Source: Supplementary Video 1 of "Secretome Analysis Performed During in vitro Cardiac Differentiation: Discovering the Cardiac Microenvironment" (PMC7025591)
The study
The authors drive human embryonic stem cells towards heart muscle cells in three-dimensional embryoid bodies and catalogue the proteins the cells release into the medium and deposit as extracellular matrix at several stages. They also use a flat monolayer differentiation protocol, with two stem cell lines (HES3 NKX2-5 eGFP/w and H1), as a second model.

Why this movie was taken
It is part of the check on the monolayer protocol. It shows a live HES3 NKX2-5 eGFP/w culture at day 15 of differentiation. The line carries an eGFP reporter for the cardiac gene NKX2-5, but this movie is a single greyscale view, apparently transmitted light, with no fluorescence colour shown. The paper does not name the rounded darker areas in the field. Frame interval, playback speed and scale are not given; there is no clock or scale bar.

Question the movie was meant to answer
What state has the culture reached by day 15, and does the cell layer show any activity, and if so where and in what pattern over time?

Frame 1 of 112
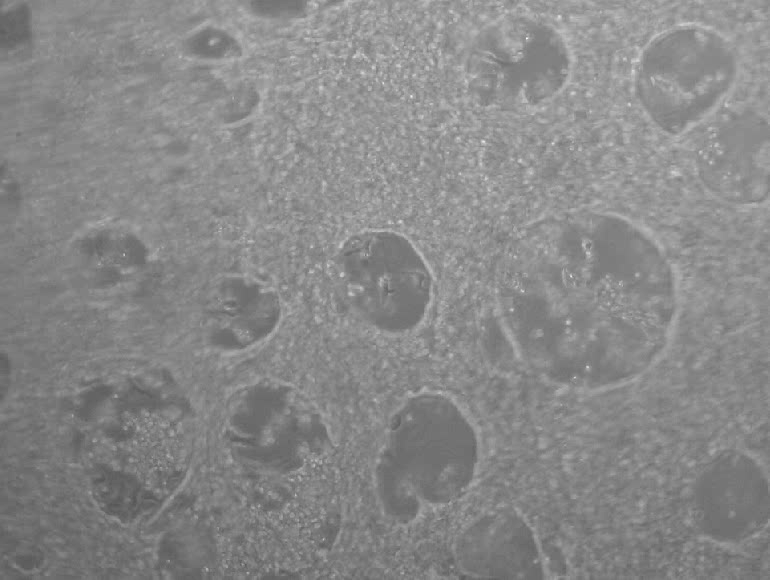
By day 15 this human stem cell culture has become a dense, continuous cell layer, and the movie asks whether that layer works as heart muscle. In other cultures at this stage, the young cardiomyocytes fire spontaneously: each action potential lets calcium in, calcium release from internal stores adds to it, and the sarcomeres shorten. Gap junctions pass the depolarisation on, so coupled cells twitch as a sheet, while non-muscle cells and matrix are pulled along passively.

Here the cells are packed so tightly that single outlines are lost in a granular texture. Toward the left side the grains soften into parallel streaks, which probably means that part of the sheet was moving during the exposure, although cells or matrix aligned in one direction could look similar in a single frame. Many rounded, smoother areas interrupt the layer. Their curved, refractile rims would suit openings whose edges are drawn smooth by tension in the surrounding tissue, with thin cell patches and rounded, possibly dying cells inside; fluid-filled blisters or cysts are another possibility, and the paper does not name them.

Transmitted light cannot tell which cells express NKX2-5, and one still frame cannot show contraction. The test is whether the sheet and these rims shift and return repeatedly, and whether distant regions do so together.

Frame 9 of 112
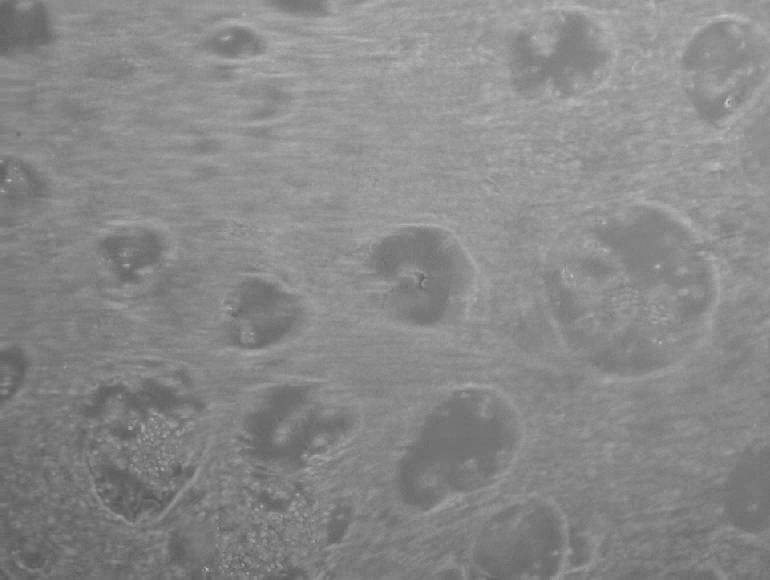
The muscle layer is now pulling on itself: within these few frames most of the sheet surges in one direction, accelerating as it goes, as expected when coupled cardiomyocytes shorten together. The openings barely shift at first, then jump rightward, and the texture smears along the path of motion, so the tissue is still moving fast in this frame.

The displacement is uneven, which argues against a simple stage shift. The central and right-hand openings travel farthest, while the crowded, granular patch at the lower left moves least and stays crisp, perhaps because it is non-contractile or better anchored. The central opening changes outline and the one below it shears, so their rims are deforming with the tissue. The pull probably comes from contracting cells toward or beyond the right side, though recoil from an earlier contraction is possible until a return is seen.

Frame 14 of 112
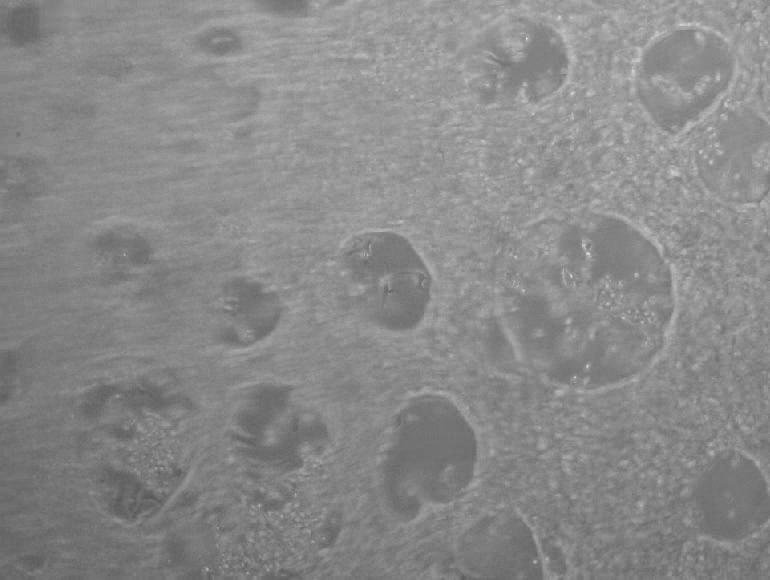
The sheet has now reversed and is pulling back leftward, so this is a push-and-return movement rather than one-way drift, as expected of beating muscle. The reversal passes through the tissue in order: the right side turns back first, while the left side is still finishing its rightward travel, and only then does the left follow. By this frame the right-hand cells are sharp and nearly still, but the left is smeared by motion.

The central opening records this lag: its right rim moves in before its left rim follows, so it narrows briefly, then widens again. Compliant tissue is therefore being squeezed and released locally.

The return is probably elastic recoil as cross-bridges detach and calcium is cleared, though contraction of left-hand cells could also cause it. The lag may reflect electrical spread or slower mechanical coupling. The lower-left granular patch again moves little, supporting firmer anchorage or weak contractility there.

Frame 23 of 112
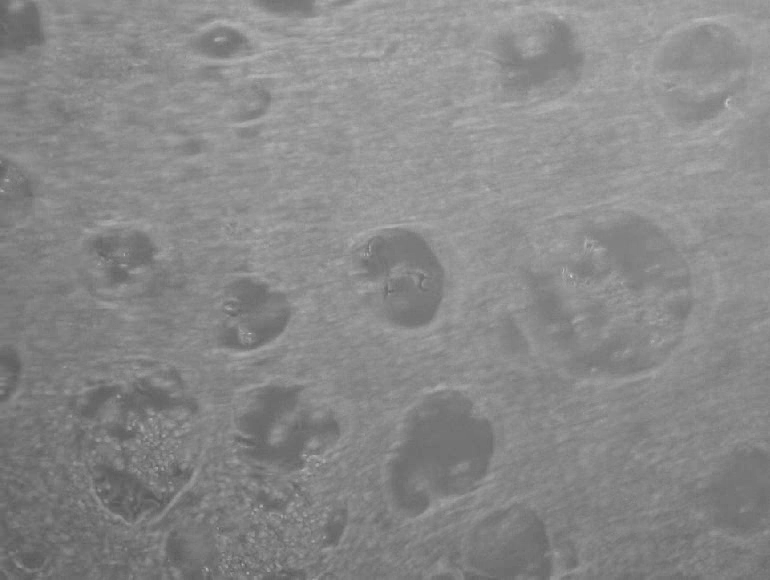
The sheet finishes relaxing and starts a second rightward pull, so the movement is repetitive, as expected of spontaneously beating muscle. The left-hand cells complete their return and turn crisp, but by then the right-hand tissue is already creeping back rightward. The layer therefore never rests as a whole: each part pauses only briefly at its own turning point, so no shared diastole shows in the motion, whatever calcium is doing.

The right side moves first again: its opening rims shift while the left remains near its turning point, and then cells across the centre and right begin to smear with speed. The central opening and the one below it widen as their right rims outrun their left, so the tissue is being stretched toward the right. Active contraction toward or beyond that side would do this, but so would slow re-lengthening there after the leftward swing; electrical activation itself is not visible.

Some bright material inside the central and large right-hand openings stays almost fixed while the rims slide past. It is probably attached to the dish, which supports real gaps in the sheet over fluid-filled cysts.

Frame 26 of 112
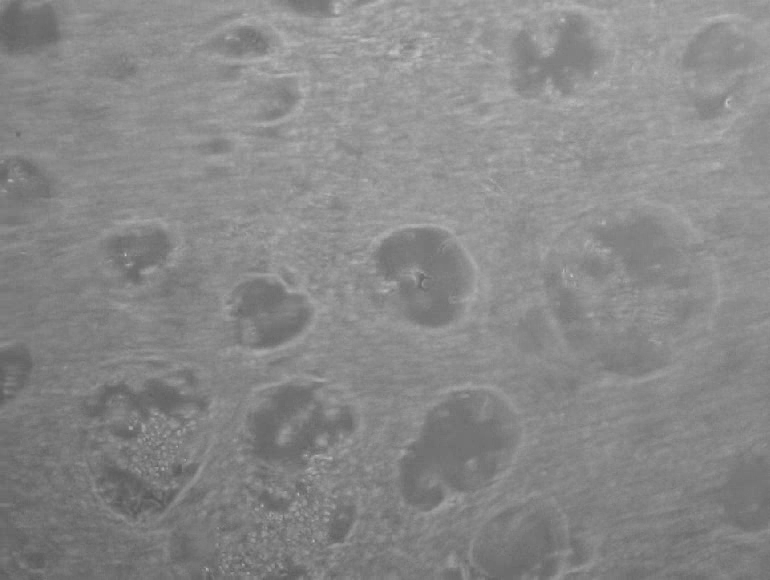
The second pull now takes in the left half of the sheet as well. Left-hand openings that lagged have moved rightward, so the movement again reaches the left after the right. Repeating this order favours a consistent activation or mechanical path across the layer, though without a voltage or calcium signal I can't separate the two.

The tissue is still being stretched unevenly. The central opening, its left-hand neighbour and the one below all widen as their right rims outrun their left, whereas the large right-hand opening shifts almost as a unit. The uppermost left-hand opening has by now travelled about as far as the large opening on the right, so much of the motion is the upper sheet being carried bodily, with local stretch added where one side leads. Cells beyond the right side could be pulling it along. The crowded lower-left patch moves less than the centre, again consistent with firmer anchorage or weak contractility.

Bright specks in the central and large openings, and one at the upper-right opening, stay put as the rims pass them. This strengthens the idea that they are stuck to the dish and that the layer slides over it locally. No return is visible yet.

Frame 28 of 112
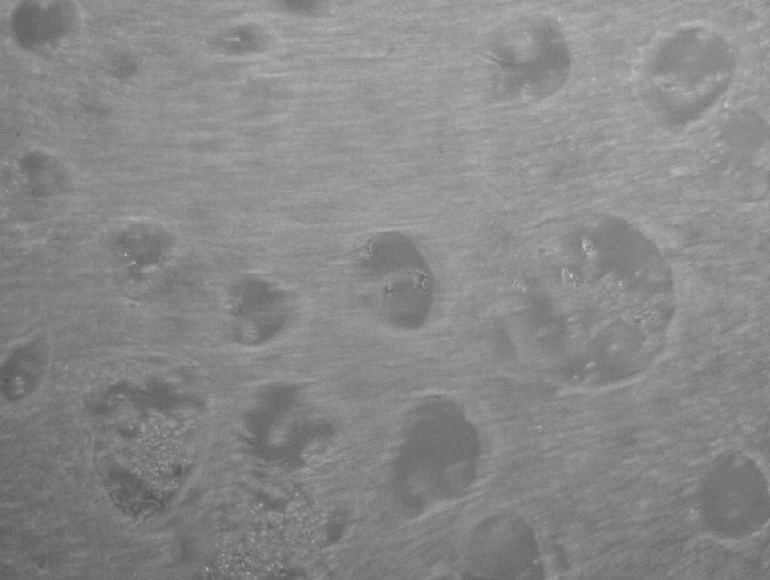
The second beat now reverses, and the sheet shortens across its middle. Right-hand and upper openings swing back leftward, while those at the far left edge are still travelling rightward. The tissue between is squeezed: the central opening and the one below it narrow because their right rims come in further than their left, and the central opening's left-hand neighbour loses its stretched outline. This is the same right-first reversal as in the first beat, so the sequence is reproducible.

Because the two sides converge, active shortening of cells in the middle is possible, but a recoil that reaches the left late would look similar. Motion alone cannot locate where calcium and cross-bridges are active: in other human cardiomyocyte sheets, the order in which regions began to move did not necessarily follow the order of electrical excitation (PMC7511828).

The central opening's right rim has slid back almost to a bright speck that has not moved, and the lower-left granular patch again barely shifts, both consistent with attachment to the dish.

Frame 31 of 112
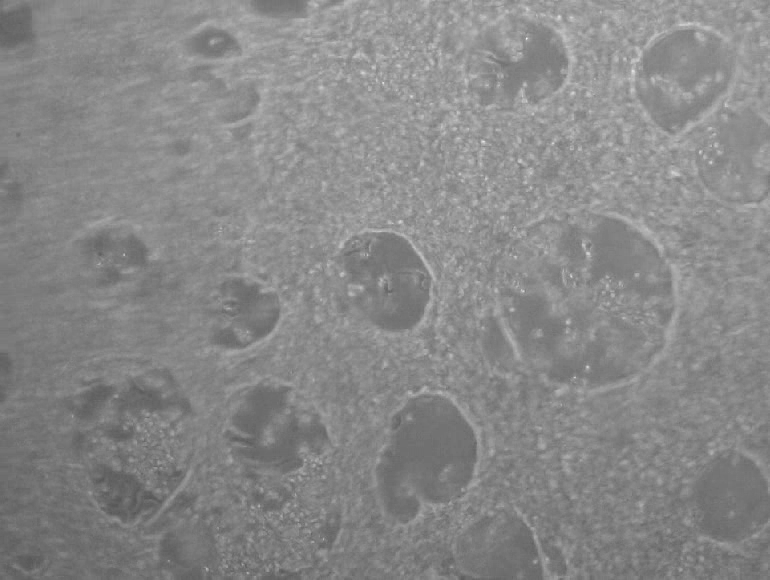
The second beat is now completing its return on the left, while the right-hand sheet is already almost at rest. Cells on the right and across the centre have slowed enough to look granular again, but left-hand cells are still smeared by leftward motion, with openings at the far left carried partly out of view. The return lags from right to left, as in the first beat.

The middle tissue lengthens slightly again: both rims of the central opening finish their leftward swing, but the left rim has further to go, so the opening widens a little, and its lower neighbour does so more clearly. This fits release of the brief squeeze as cross-bridges detach, but late contraction at or beyond the left side could also pull it open.

At the lower left, the rim of one opening slides leftward while its granular contents barely shift. These granules are probably dish-attached cells or debris inside a gap, so their stillness says little about contractility in the sheet itself, contrary to my earlier reading.

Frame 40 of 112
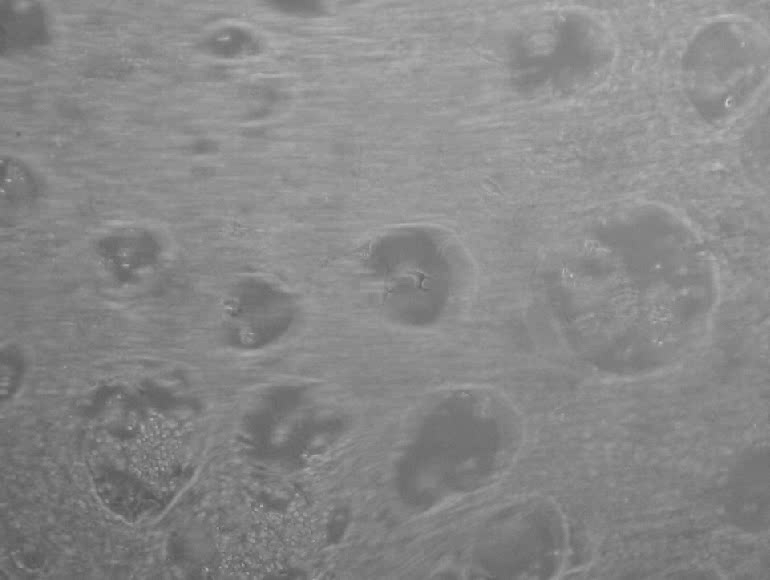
The sheet finishes relaxing and launches a third rightward pull, so the beating is sustained. Left-hand cells complete their return and turn granular as they slow, while the right-hand tissue is already creeping back rightward. The rest between beats is therefore not shared by the whole layer. That slow creep could be early shortening or passive recoil; the fast surge that follows is more like a contraction upstroke.

By this frame the centre and much of the left are smeared by speed, the far right looks less smeared and is perhaps already slowing, and the lower-left corner stays crisp. The right leads for a third time, which supports a stable activation or mechanical route.

Local stretch also repeats: the central opening and its lower neighbour widen and shear, while the large right-hand opening travels almost as a unit. Specks inside the central and large openings again hold still, supporting attachment to the dish. Spacing between the pulls looks broadly similar, but the rhythm can't be timed without a known frame interval.

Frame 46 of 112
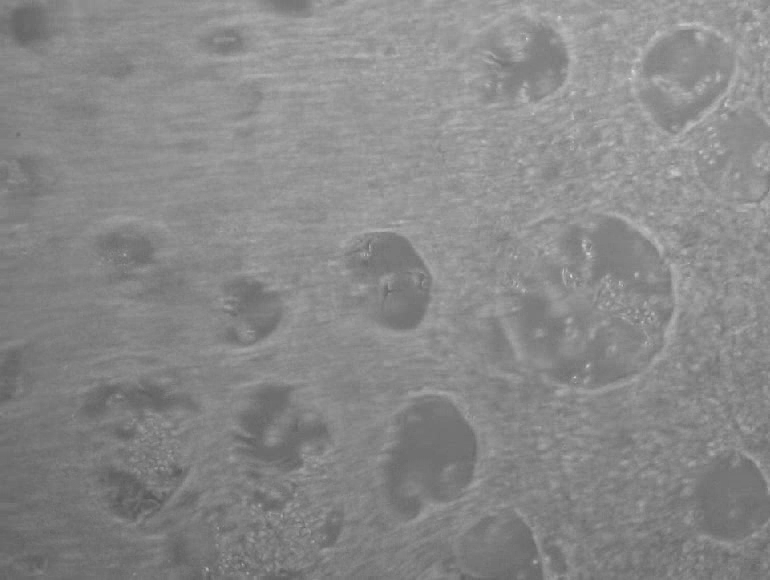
The third beat has turned around, and the sheet is in its return stroke, again led by the right. Right-hand cells first race leftward while left-hand cells, still carried further right, come sharply into focus near their turning point. By this frame the roles have swapped: right-hand tissue has slowed and looks granular, while the left is smeared by its own leftward return.

The central opening and its left-hand neighbour narrow because their right rims come in further than their left, so the tissue between the two sides is squeezed as before. Three repeats of this sequence make random drift unlikely and suggest a stable coupled pathway, but still don't separate active shortening from recoil.

In the large right-hand opening, one bright speck stays fixed while nearby granules blur during the fast phase. Its contents are therefore probably mixed: some material attached to the dish, and some thin cell patches tethered to the beating sheet, which refines my simpler picture of stationary contents.

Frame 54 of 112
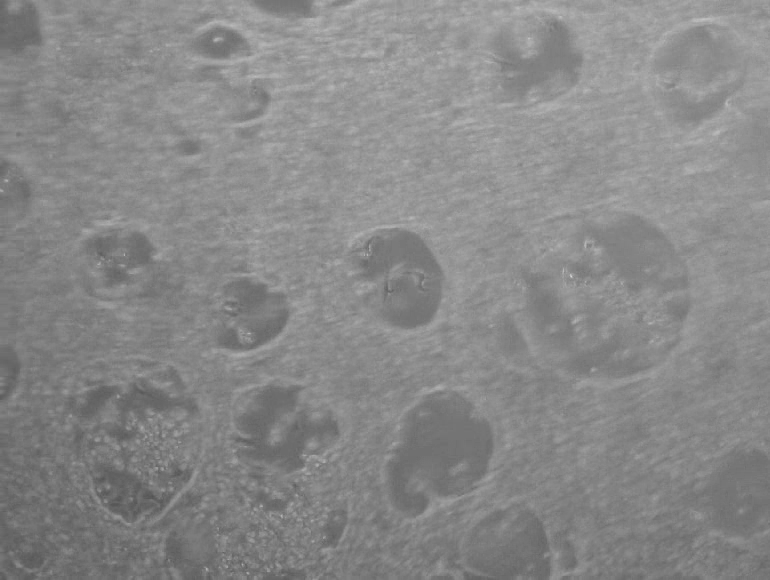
The sheet completes its third beat and fires a fourth, again from the right. Left-hand cells finish their return and turn granular just as the right-hand tissue begins to creep rightward, so the turning point passes across the sheet and there is no moment when all of it rests. The creep widens the central opening as its right rim leads, and by this frame the right half is smeared by speed. The left has shifted less, roughly half to two-thirds as far.

The creep gathers speed without a halt, which fits early shortening on the right, but continued slow re-lengthening after the last leftward swing would also run straight into the next pull. The smear on the right slopes a little upward, so the pull there probably runs obliquely rather than straight across.

The four pulls recur roughly every 15 frames, which suggests a fairly regular spontaneous rhythm. A single pacemaking area may set it, but the right-first motion need not mark where excitation starts. In the large opening, two bright specks stay fixed while nearby granules blur, again pointing to mixed dish-attached and sheet-tethered material.

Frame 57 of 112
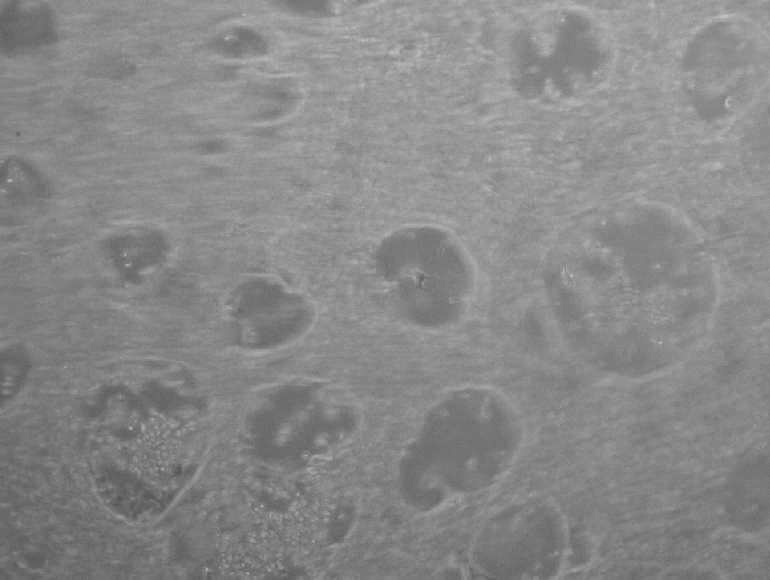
The fourth pull now spreads into the left half of the sheet while the right side begins to slow. Left-hand openings that had shifted only a little have moved well rightward and their surrounding cells are smeared lengthwise, whereas cells in the upper centre and right look granular again, probably nearing their turning point. The right-to-left order therefore holds for a fourth beat.

The zone of stretch has extended left with it. The opening left of centre and the one below centre widen as their right rims outrun their left, and the central opening stays widened too, because its right rim is still ahead. Right-hand openings also rise slightly, supporting an oblique pull there, while the left moves nearly straight across.

In the central opening, the left rim has slid over one fixed speck and meets a thin line that runs to another. The line has kept its place through the earlier beats, so it is probably a strand or scratch-like piece of debris lying with the specks, which the sheet rides over. No return is visible yet.

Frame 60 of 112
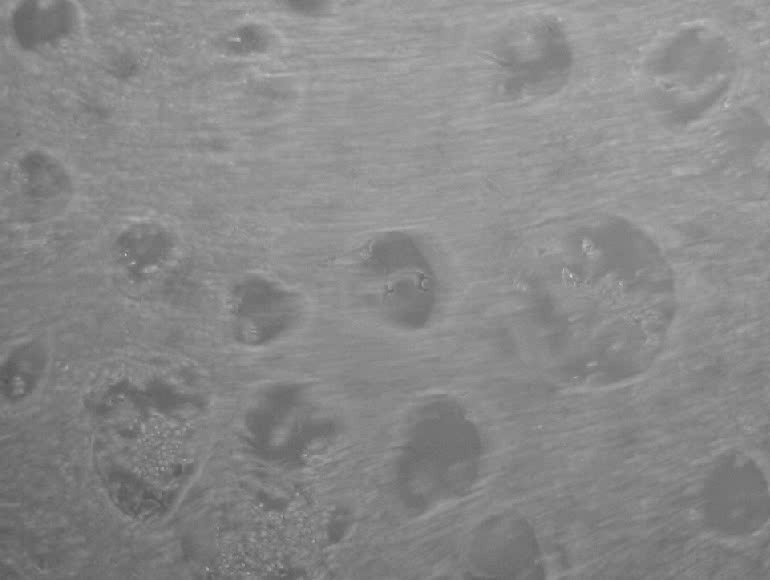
The fourth beat has turned around, and its return stroke is squeezing the middle of the sheet. Right-hand tissue has swung back leftward and slightly downward, retracing the oblique path of its outward pull, while openings along the far left edge have continued rightward and their surroundings have come into focus near the end of their travel. The turning point therefore reaches the left last for a fourth time.

The central opening, its left-hand neighbour and the one below all narrow, mainly because their right rims come in while their left rims shift much less; the large right-hand opening moves back mostly as a unit. Active shortening of middle cells or a recoil that arrives late on the left could both do this.

The left rim has uncovered the second speck in the central opening, and both specks and the thin line between them are where they were before. They did not travel with the tissue, so the sheet has slid across them rather than carrying a strand with it.

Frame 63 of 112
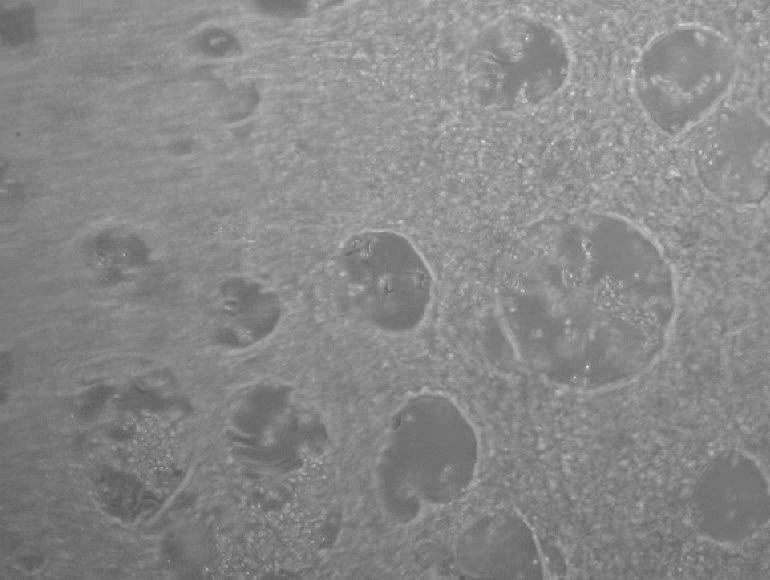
The fourth beat is finishing its relaxation on the right while the left is still in mid-return, so the return again crosses the sheet from right to left. Right-hand cells have become granular and their opening rims crisp, with the right rim of the large opening almost stationary. Left-hand cells remain smeared along the direction of travel, and openings at the far left edge have been carried partly out of view.

The tissue around the central opening and the one below it lengthens as their left rims move away much further than their right rims. The central opening's left-hand neighbour, squeezed earlier, now moves mostly as a unit. The local squeeze is therefore being released, probably as cross-bridges detach, although a late pull from the left would look similar.

The two specks in the central opening hold their places, and the line between them persists, though fainter now that the tissue around it is sharp. That is what material fixed to the dish would do.

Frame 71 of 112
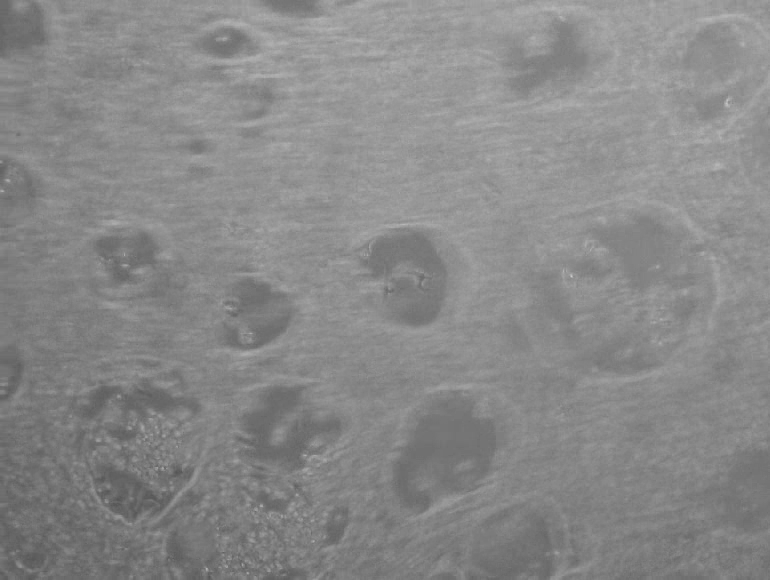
The sheet finishes its fourth relaxation and fires a fifth contraction, with the right leading again. Left-hand cells settle and turn granular while right-hand tissue is already creeping rightward. The creep reaches the centre over several frames, then a larger, faster jump smears the centre and right. In that jump right-hand openings travel up to about twice as far as left-hand ones, and the lower-left patch stays crisp.

That change of speed weakens my inference that the creep is early shortening: it may be passive re-lengthening, with the jump marking the calcium-driven contraction of coupled cells. Uneven frame capture could exaggerate the abruptness. The pulls still recur about every 15 to 16 frames, so neither the rhythm nor the leading side has visibly changed over five beats.

In the central opening, the two specks and the line between them again keep their places while the right rim pulls away, as expected of dish-attached material.

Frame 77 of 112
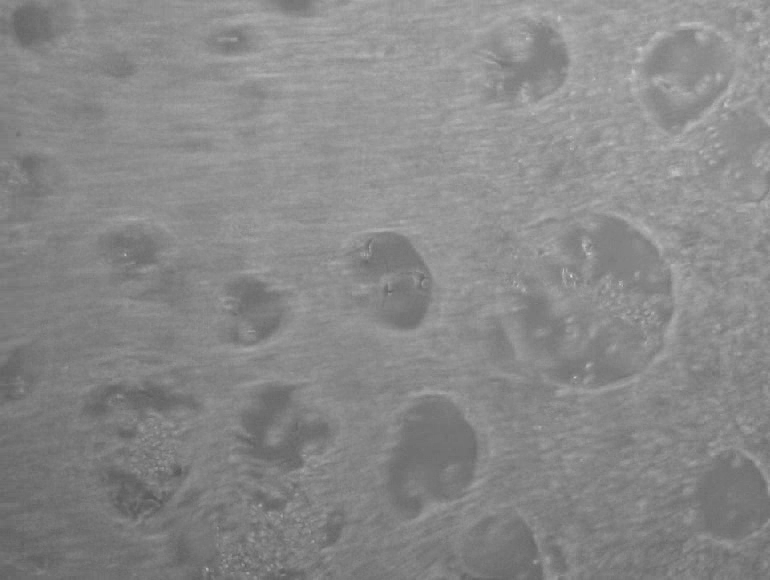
The fifth beat turns around and passes into relaxation, again with the right leading. Left-hand cells first come into sharp focus near the end of their rightward travel while right-hand tissue is already smeared by its leftward return. By this frame the right-hand cells are granular with crisp rims, and the left is smeared in mid-return.

The middle tissue shortens as before: the large right-hand opening comes in while the central opening's left-hand neighbour is still further right, so the distance between them falls. That fits either active shortening there or a recoil that reaches the left late. Five similar cycles make a stable, coupled beating pathway likely.

In the central opening, the left rim slid rightward over two fixed specks and then uncovered them in the same places, strong evidence that the sheet moves over dish-attached material. The line between the specks is also where it was although the rims have moved, so it too is probably a fixed thread or debris.

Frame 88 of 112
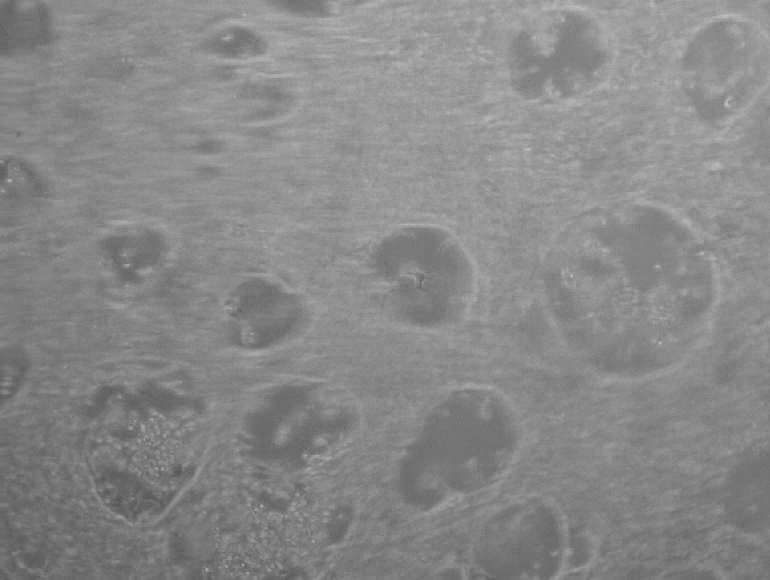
The sheet finishes its fifth relaxation and launches a sixth contraction, again from the right. As left-hand cells end their return, the centre and the cells just left of it turn crisply granular, so that part of the sheet is briefly almost still, while the far left is still settling. Right-hand tissue then creeps rightward while the left-hand openings hold their places; they shift only a few frames later. The creep stays slow and fairly steady, then gives way to a jump about three times faster. That supports two phases of motion: perhaps passive re-lengthening, or a weak pull from tissue out of view, followed by calcium-driven shortening of the coupled cells.

The central opening and the one below it widen as their right rims outrun their left, and the large opening rises slightly, repeating the oblique pull. About 16 frames separate this surge from the last, so the rhythm holds.

In the central opening, the left rim covers two of three fixed specks, and only the part of the line beside the exposed speck remains visible. This favours a fixed thread or debris, overridden by the sheet.

